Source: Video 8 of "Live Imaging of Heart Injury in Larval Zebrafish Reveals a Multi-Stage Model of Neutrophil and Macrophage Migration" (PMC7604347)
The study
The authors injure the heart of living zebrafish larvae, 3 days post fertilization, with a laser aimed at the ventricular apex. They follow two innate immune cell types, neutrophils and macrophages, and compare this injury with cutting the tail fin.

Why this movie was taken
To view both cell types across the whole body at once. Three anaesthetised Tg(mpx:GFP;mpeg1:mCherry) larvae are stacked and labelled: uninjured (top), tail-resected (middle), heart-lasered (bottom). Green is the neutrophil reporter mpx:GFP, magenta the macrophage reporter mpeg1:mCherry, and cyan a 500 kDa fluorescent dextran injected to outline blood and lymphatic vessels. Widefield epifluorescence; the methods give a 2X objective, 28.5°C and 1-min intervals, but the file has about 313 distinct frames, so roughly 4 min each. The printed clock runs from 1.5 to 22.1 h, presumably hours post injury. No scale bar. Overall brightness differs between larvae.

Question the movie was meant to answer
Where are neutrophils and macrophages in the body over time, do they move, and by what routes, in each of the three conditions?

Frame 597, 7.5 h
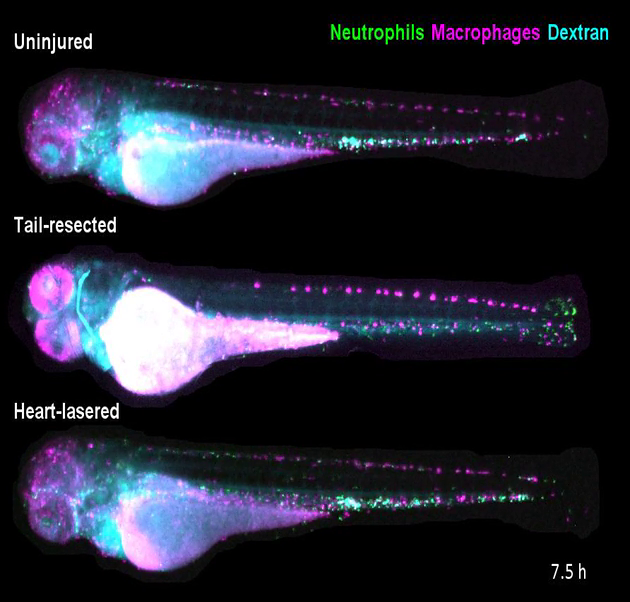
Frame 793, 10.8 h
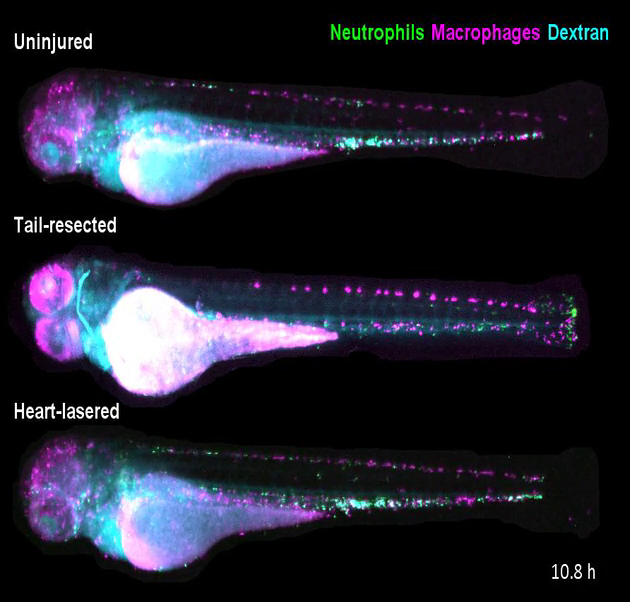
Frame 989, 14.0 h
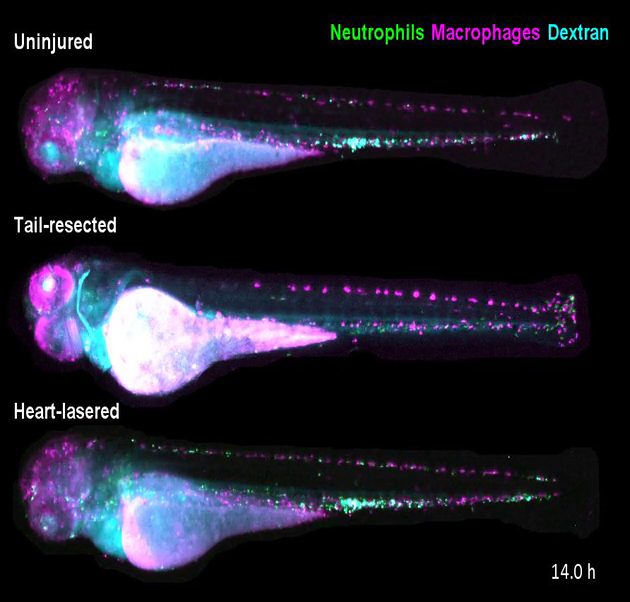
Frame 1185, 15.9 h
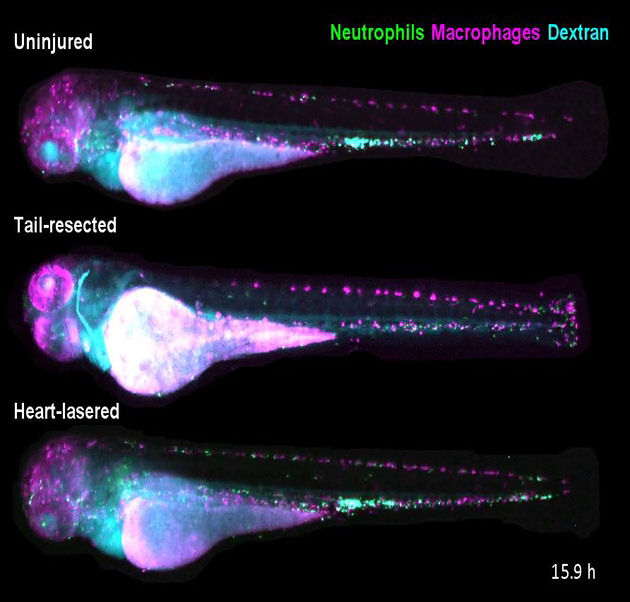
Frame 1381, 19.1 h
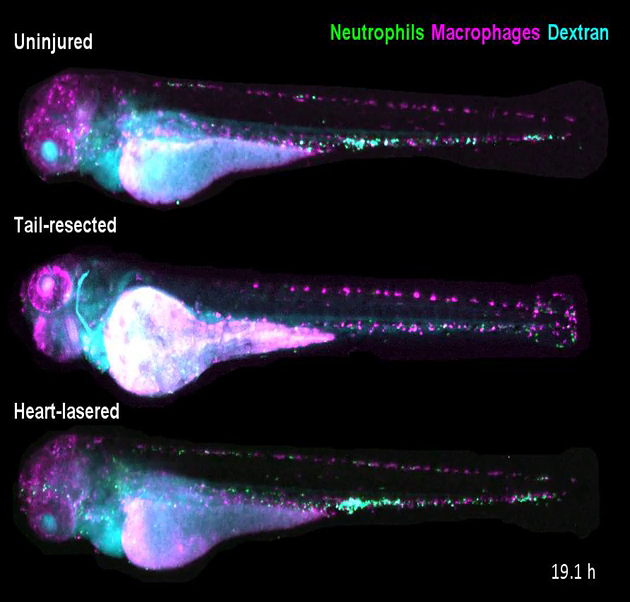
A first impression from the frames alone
The niche reserve condenses into one bright focus when the tail is not cut. Frames: mpx:GFP cells spread along the niche early on. By about 5-7.5 h a compact bright focus forms behind the yolk extension in both larvae with intact tails. It persists in the lasered larva to 22.1 h and is looser in the uninjured larva by then. The resected larva never forms it. Inference: a preferred stromal or vascular site may hold or expand neutrophils unless a wound drains it. Dextran overlaps the focus, so tracer uptake by caudal vein scavenger endothelium or by phagocytes could add to the brightness.

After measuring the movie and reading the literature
Front tail-niche neutrophils stay unless tail is cut
In two zebrafish larvae with intact tails a patch of neutrophils just behind the yolk was there from the first frame and lasted to the end, with only a small or temporary tightening, while in the one larva with a cut tail the same place lost most of its neutrophil signal.

The caudal haematopoietic tissue (CHT) is the larval tail's neutrophil store. The first reader saw it condense into one focus in larvae with intact tails. Against that claim first: the patch behind the yolk extension is already enriched at the first frame in 2 of 2 intact larvae, a second group forms at the posterior end, and once the blue component is removed the tightening is temporary in one larva and slight in the other. With that correction the uninjured share in the front 38 px goes from 0.39 to 0.46 at 7.5-15 h and back to 0.39. The lasered share goes from 0.42 to 0.47, and is flat with a narrower 24-px window. Uncorrected green shows more: 0.41 to 0.49 to 0.44, and 0.41 to 0.53.

The blue-minus-red share rises strongly in the lasered larva, 0.45 to 0.62. Dextran uptake near the patch, or crosstalk, could therefore account for much of its late brightening. This signal is not pure dextran: it follows green, and dorsal neutrophils in the uninjured larva are almost as cyan. The correction may thus remove real GFP, and saturation may hide some gain. I cannot separate these in a rendered movie.

I also withdraw a general statement that the rest of the niche thins. Corrected signal outside the patch is flat in the uninjured larva (41 to 39) and falls only in the lasered one (59 to 43). In the uninjured larva the patch itself gained about 26% for some hours and then lost it. Temporary entry or local production would fit, but cells are about one pixel wide and could not be tracked.

What stands firmest is the contrast. In 1 of 1 resected larva the front share halves (0.36 to 0.18) and its corrected signal falls by about 70% (27 to 8), while green cells collect at the wound. That is the paper's own result: Fig 4C plots CHT neutrophil loss after tail cut, Fig 4D shows none detected after heart laser, and Fig 5B shows partial emptying at 3 hpi. Figs 4 and 5B also show grouped neutrophils at the front of the CHT, whereas Fig 3A shows a more dispersed pattern.

Retention of CHT neutrophils by Cxcl12/Cxcr4 is known, but retention, division and migration are all untested here. With one larva per condition, and no usable repeat in the 2 other movies opened, what remains new is a small positional detail: the unequal spread along the CHT and its temporary tightening. A special niche cannot be claimed.

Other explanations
(1) Blue-channel contribution: dextran uptake in or near the patch or channel crosstalk makes it look brighter and tighter; as main cause of the late lasered rise about 35%, of the uninjured rise about 15%. For: blue-minus-red share rises 0.45 -> 0.62 in the lasered larva, its inside value 24 -> 30 while outside falls 29 -> 17; late blue/green 0.88 inside vs 0.80 outside. Against: in the uninjured larva blue/green is equal inside and outside, isolated dorsal cells are nearly as cyan (0.91), and blue-minus-red tracks green; resected wound cells are greener (0.60-0.76), so crosstalk is not shown to be universal. (2) Clearing haze and display contrast: contributes to uncorrected shares; does not explain the corrected uninjured gain or the drained resected niche. (3) Temporary convergence or local production of neutrophils in the uninjured larva: fits inside +26% with the neighbouring segment falling 20.5 -> 18.5 and total nearly level; about 15%; no tracks. (4) Larva-to-larva variation in pattern and timing: cannot be excluded with n = 1 each.

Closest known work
Nearest: PMC7604347 (source, opened): already reports CHT neutrophil depletion after tail cut and none detected after heart laser, with averages over 19 larvae; left as new is only the uneven distribution along the CHT and its small or temporary tightening in 2 larvae. PMC6684839 (opened at passages): Cxcr4b/Cxcl12a retains larval CHT neutrophils, citing Walters 2010 and Paredes-Zuniga 2017 (not opened); no anterior patch in passages seen. PMC10427629 (opened at passages): CHT- versus rostral-derived neutrophils at rest and after fin cut; no patch in passages seen. PMC5105072 CHT neutrophil expansion on infection, and PMC9977867 CHT stroma, both opened at passages; different questions. Nine searches of titles and abstracts found no report of the anterior tightening.

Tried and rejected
My first reading, that the rest of the niche thins in both intact larvae, was narrowed: after correction outside signal is flat in the uninjured larva. Blue-minus-red is not a clean dextran measure because it scales with green, so the correction may remove real GFP; both versions are reported. The lasered result depends on window: corrected share rises with 38 and 55 px, flat with 24 px. Kymographs could not show cells entering the patch. Early thresholded areas in the resected larva are dominated by haze. Videos 6 and 7 too short.

